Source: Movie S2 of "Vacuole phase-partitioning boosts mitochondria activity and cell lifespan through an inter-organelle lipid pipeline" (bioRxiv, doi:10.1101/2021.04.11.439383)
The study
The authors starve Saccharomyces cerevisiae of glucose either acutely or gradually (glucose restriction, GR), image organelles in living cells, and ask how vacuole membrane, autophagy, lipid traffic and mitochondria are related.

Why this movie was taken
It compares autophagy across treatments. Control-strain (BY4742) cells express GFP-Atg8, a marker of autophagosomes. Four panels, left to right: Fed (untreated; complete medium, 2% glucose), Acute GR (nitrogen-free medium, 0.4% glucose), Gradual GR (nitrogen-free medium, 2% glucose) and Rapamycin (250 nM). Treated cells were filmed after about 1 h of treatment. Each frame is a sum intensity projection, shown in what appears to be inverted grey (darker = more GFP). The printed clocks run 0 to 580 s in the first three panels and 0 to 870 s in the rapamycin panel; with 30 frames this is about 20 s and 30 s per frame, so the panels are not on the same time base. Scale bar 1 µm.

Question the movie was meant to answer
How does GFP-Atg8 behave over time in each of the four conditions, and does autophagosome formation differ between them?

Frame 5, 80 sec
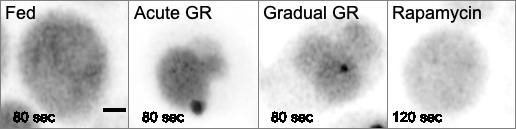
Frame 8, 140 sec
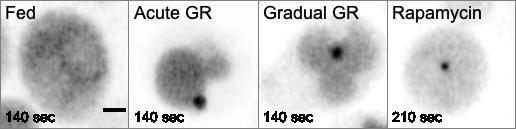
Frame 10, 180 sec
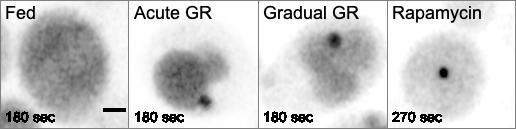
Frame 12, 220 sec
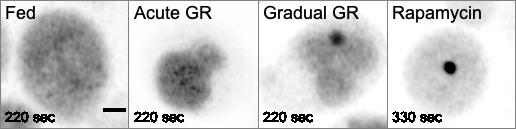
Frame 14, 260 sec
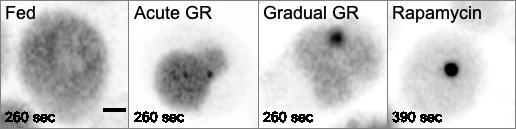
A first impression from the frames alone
Repeated short-lived, half-micron Atg8 assemblies in one cell. Frames: large Atg8 assemblies appear at the edge (20-180 s), notch (240-320 s), opposite edge (400 s only) and lobe junction (440-460 s), besides the bulging body. Some appear or vanish within 20 s. Gradual GR and rapamycin each show one course lasting over six minutes. Knowledge: autophagosomes in nitrogen-starved yeast usually take several minutes. Inference: these may be frequent fast autophagosomes, aborted phagophores, or reversible Atg8 clustering under low energy. A sum projection makes simple focus loss less likely if the stack spans the cell, which is not stated.

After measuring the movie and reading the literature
Several Atg8 bodies in one starved yeast cell
One yeast cell short of glucose and nitrogen shows three clear autophagosome-like bodies within ten minutes, which the source paper already marks, counts and times; whether a spot that vanishes and reappears is one moving body or several brief ones cannot be decided from this movie.

What cannot be tested comes first. The movie holds one cell per condition, with no vacuole-membrane marker, atg mutant, flux assay or z-stack. The paper's other movies carry no Atg8. Fusion, abortion and clustering therefore cannot be separated directly.

What is seen: three clear Atg8 bodies in the single acute-GR cell. The first lies at the lower edge from 20 to 180 s. The third is the upper-left bulge, from 320 to about 440 s, which becomes a ring at 420 s and fades. Both move less than 0.5 µm per frame. The second starts at the notch at 240 s. A weak fourth may be present from 500 to 560 s.

The second body is the only real puzzle. It is at the notch to 320 s, a patch is at the lobe junction at 340 s, nothing exceeds texture at 360-380 s, a 0.37 µm spot appears at the lower right at 400 s only, nothing is clear at 420 s, and a spot is at the junction again at 440-460 s. At cut-offs from 36 to 45 this is three on-periods. One moving body would explain the repeated junction position, and the cell does rearrange around 380-420 s even with all spots masked. Against that, one step of 0.99 µm in 20 s exceeds the gradual body's maximum of 0.61 µm, and the cell is not changing unusually at that step. I put one body at about 50%, partly seen separate autophagosomes at 25% and truly brief assemblies at 15%.

Controls cut both ways. The rapamycin body also vanishes in one 30 s step, but does not return. The gradual body dims once but never drops to texture level in frames 5-22. Loss with return is seen only in the acute cell, on one body or group of spots.

The paper reports the main finding. Figure 3B shows this same cell, 40 s shifted, with three arrowheads on distinct formation events. Figure 3E gives about 2.6 events per 10 min in acute GR against 0.8 and 0.7; Figure 3D gives mean life cycles of about 4, 3.5 and 7 min for acute, gradual and rapamycin. Thus 'repeated' is published, while 'shorter-lived than in gradual GR' does not hold in the population: the gradual cell shown is a long example. Figure S2 adds stills only.

What is left is an undiscussed loss and return of Atg8 signal in one cell, its cause untested. A full-depth, faster recording with a vacuole-membrane marker would decide.

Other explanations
Rivals for the late spots only (400 and 440-460 s), as an alternative to the one-body reading (about 50%):
Separate ordinary autophagosomes, each seen in only part of its life because of depth or motion: about 25%. For: gaps and large steps. Against: nothing direct; not tested, stack depth not found.
Truly brief assemblies, either aborted phagophores or reversible clustering: about 15% together (abortion about 10%, low-energy clustering about 5%). For: one-frame spot at 400 s, and loss with return is seen only in the acute cell. Against: faster than any life cycle in Fig 3D (minimum about 2 min, although short events may have been excluded from that plot); body 3 in the same cell makes a ring; Atg6 and PI3P markers associate with Atg8 bodies in other acute GR cells (Fig S1B, 4E-H), which does not test these spots.
Other Atg8-positive material, such as an endosome-linked body tumbling between lobes: about 10%; Fig 4E shows Atg8 bodies next to rearranging vacuoles.
Cause of the gaps: leaving the imaged depth or moving during the stack is a separate, untested question. For: texture sharpness varies, S1 x-z views show only half a vacuole (a different experiment). Against: panel intensity is flat, though a small spot would hardly change it, and the gradual body never drops out in frames 5-22.
Noise: below 2% for bodies 1-3; about 35% for body 4.

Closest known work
Nearest: the source preprint (10.1101/2021.04.11.439383, opened): same cell, same three events, counted and timed. Left over: only the loss and return of body 2 in 1 cell, cause untested.
PMC7154291 (opened, passages): glucose versus nitrogen starvation in yeast by GFP-Atg8 processing and Atg puncta; same markers, no lifetimes in the passages read.
PMC5868950 (opened, passages): GFP-Atg8 in starved septin mutants; no lifetimes in passages read.
PMC8693860 (opened, passages): Atg1 regulation of autophagosome formation; passages found were biochemical methods only.
PMC5841931, PMC5509253, PMC7615381 (opened; keyword search gave no match).
PMC10607680 (abstract only): Atg8 phagophores accumulating on vacuoles in mutants; differs.
That yeast Atg8 puncta usually last several minutes is general knowledge, not verified here in an independent paper.

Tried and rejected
Repeated frames: none. Bleaching: Acute panel mean flat. First detector cut at the clock and made false edge peaks; redone with a clock mask. The noise floor of a check (about 44 in every frame) was contaminated by edges and not used; a check repeats the search inside the cell. My first draft called abrupt change 'not special to acute GR'; narrowed, because loss with return is seen only in the acute cell. It also said body 2 jumps whenever the whole cell changes most; true for frames 20-22, false for the 0.99 µm step at frames 17-18. One-body linking lowered from 60% to 50%. Single Gradual and Rapamycin cells as lifetime controls: rejected, since Fig 3D shows similar acute and gradual lifetimes. S1 and S3 as repeats: no Atg8. Searches for yeast Atg8 lifetimes gave no directly comparable paper.

